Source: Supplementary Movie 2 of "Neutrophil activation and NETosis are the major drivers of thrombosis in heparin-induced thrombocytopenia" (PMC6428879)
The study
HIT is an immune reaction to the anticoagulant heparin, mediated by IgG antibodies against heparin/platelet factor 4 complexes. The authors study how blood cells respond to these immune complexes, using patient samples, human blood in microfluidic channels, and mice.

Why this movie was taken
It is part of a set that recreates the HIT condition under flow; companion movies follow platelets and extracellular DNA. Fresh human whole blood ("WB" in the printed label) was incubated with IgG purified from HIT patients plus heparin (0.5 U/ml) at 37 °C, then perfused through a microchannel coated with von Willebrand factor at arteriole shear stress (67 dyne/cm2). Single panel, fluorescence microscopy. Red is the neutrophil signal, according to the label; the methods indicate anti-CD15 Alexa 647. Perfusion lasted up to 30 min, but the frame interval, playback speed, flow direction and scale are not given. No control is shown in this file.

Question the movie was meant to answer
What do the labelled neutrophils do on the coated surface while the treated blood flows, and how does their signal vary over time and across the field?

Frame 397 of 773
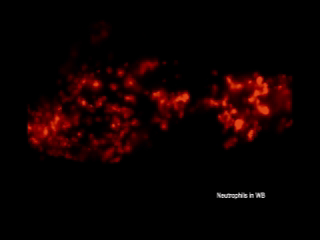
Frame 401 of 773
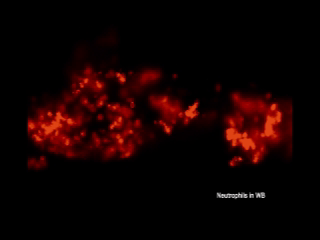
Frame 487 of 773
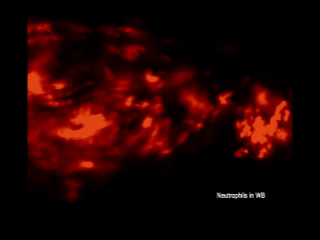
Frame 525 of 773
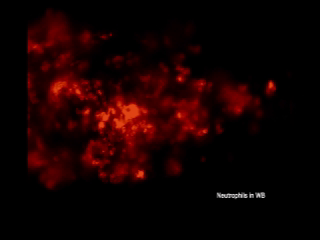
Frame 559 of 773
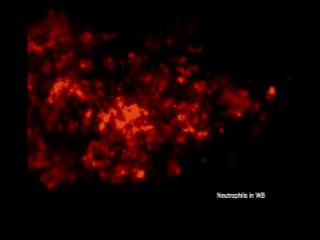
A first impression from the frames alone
The deposit slides as a soft body: upstream neutrophils streak while the downstream cluster stays sharp. Seen: by frames 486-487 CD15 bodies in the main aggregate are smeared along the inferred flow axis, the intermediate group is less smeared, and the second cluster keeps sharp granules. By 508 the layout has advanced and most of the second cluster has left view. Streak directions differ between the upper and lower parts of the aggregate, so the motion is not a uniform stage move. Inference: surface bonds failed upstream while the downstream cluster briefly took the load, so the neutrophil layer yielded like a cohesive gel instead of shedding single cells. In a thrombosis setting this resembles the step before embolisation. Recording breaks nearby hide the true speed.

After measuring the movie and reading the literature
A clot slides against a held downstream end
In one recording of blood treated to mimic an immune reaction to heparin, an adherent clot lurched downstream while a cluster ahead of it briefly stayed put, and afterwards the main clot was still in view but the cluster ahead had left.

First, what could not be tested: there are no time stamps, flow logs, collected effluent or bond-blocking movies, so the cause of this event and its outcome downstream stay open. It is one event in one field.

What is seen is real. Between frames 479 and 487 the neutrophil deposit lurches downstream. Displacement falls in order across all five regions measured: 26, 21, 18, 17 and 1 pixel, the last being the downstream cluster, which keeps its texture (r 0.99-1.00). Sharpness halves upstream and hardly changes in that cluster. A stage move or general defocus cannot do this. The event begins near 481, after small shifts and creep, and the streaks change direction with time as well as place. Frame 481 is partly an editing or compression blend, but the motion continues step by step beyond it.

The platelet movie supplies surface marks. It seems to show the same field, judged by outlines; correlation alone is only moderate. Across its corresponding cut, three of four marks stay within 5 pixels, the fourth could not be matched, and a large platelet body moves 65 pixels. Other matches are weaker: a neighbouring lobe is ambiguous, the DNA surface mark failed, and a DNA body gave contradictory shifts. The DNA foot did move 21 pixels, then 20 more.

The reader's mechanism goes further than this. Upstream bond failure is one possibility, but signal at the left edge doubles in the same frames, and new material then fills the upper left, so a mass from outside the field may have pushed the aggregate. DNA strands joining the masses make load transfer plausible, not measured. 'Gel-like' has no stress or time scale behind it.

The outcome is mixed. Of two masses, the main one stayed in view and was nearly still within three later clips, though it moved again between clips. The downstream one left view and may or may not have embolised. Labelled area fell across the cut and later rose mostly in one jump at another cut, so it does not show that nothing was lost.

In the figures and passages read, the paper reports composition and coverage, not sliding. The nearest paper opened, a simulation of thrombus deformation and release of pieces, makes this a new case of a known kind. One caution follows, by inference: coverage in a fixed field may rise because clot slides in. Continuous, time-stamped multichannel recording would settle it.

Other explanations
1. A large mass arriving from upstream pushed or overran the aggregate: about 45% as the trigger, compatible with the slip. Left-edge signal doubles in the same frames and material fills the upper left afterwards. Against the reader's 'surface bonds failed upstream': the initiating site is out of view and cannot be told apart.
2. Pump pulse or handling as the trigger: about 20%; untestable without logs.
3. Stage move as the whole explanation: about 2% for 479-487 (second cluster +1 px). Part of the +48-56 px across the cut could still be stage: the neutrophil channel has no marks, and DNA marks failed to match. Movie 1 frames 629-637 show a real layout shift of 12 px in the mark itself.
4. Editing blend or codec ghost as the whole explanation: about 5%. Frame 481 fits as 0.74 x 479 + 0.26 x 483 (R2 0.93), so it is partly blended; 483, 485 and 487 fit less well (R2 0.74, 0.79, 0.61), and features translate step by step.
5. Defocus of only the thicker upstream clot: about 5%; blur is directional and comes with 26 px translation.

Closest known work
Nearest opened: PMC7224566 (by keyword), a simulation of viscoelastic thrombus deformation and release of pieces under flow. Same: a clot deforming as a body and possibly shedding emboli. Differs: no experiment on HIT, neutrophils or NETs; no slip against a held cluster. What is left as new is one measured instance in a HIT-type clot.
PMC6428879 (source, opened): same movies, composition and coverage only in passages read.
PMC9441824 (opened by keyword): similar flow assay with VITT antibodies; no sliding passage found.
Not opened, abstract openings only: PMC13453558 (mechanics of clots formed under arterial shear, embolisation risk), PMC12732175 (NETs and platelet-driven clot contraction), PMC11552338 (single neutrophils crawling near thrombi).
Sliding and embolisation of thrombi under shear are general knowledge. 7 searches of openly licensed titles and abstracts; absence is weak evidence.

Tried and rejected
- Stage move for 479-487: rejected. For the advance across cuts: rejected only in the platelet channel, 3 of 4 marks.
- Pure blend: rejected; partial blend at 481 accepted.
- Second cluster across 487-489: shifts inconsistent, not used.
- Cross-channel registration: r mostly 0.4-0.7, too weak to prove the same field; that rests on outlines and overlay.
- DNA central body as a third point on the displacement gradient: withdrawn, unstable match.
- Coverage as evidence of no loss: withdrawn. Labelled area fell from 41.2% (487) to 18.4% (489), and most of the later rise is one jump at a cut (32.0% at 631 to 48.5% at 641), so exposure, influx or stage may explain it.
- 'Step before embolisation': not testable without effluent.
- Movie 6 was opened but not viewed; Movies 4 and 5 were viewed but not tracked.

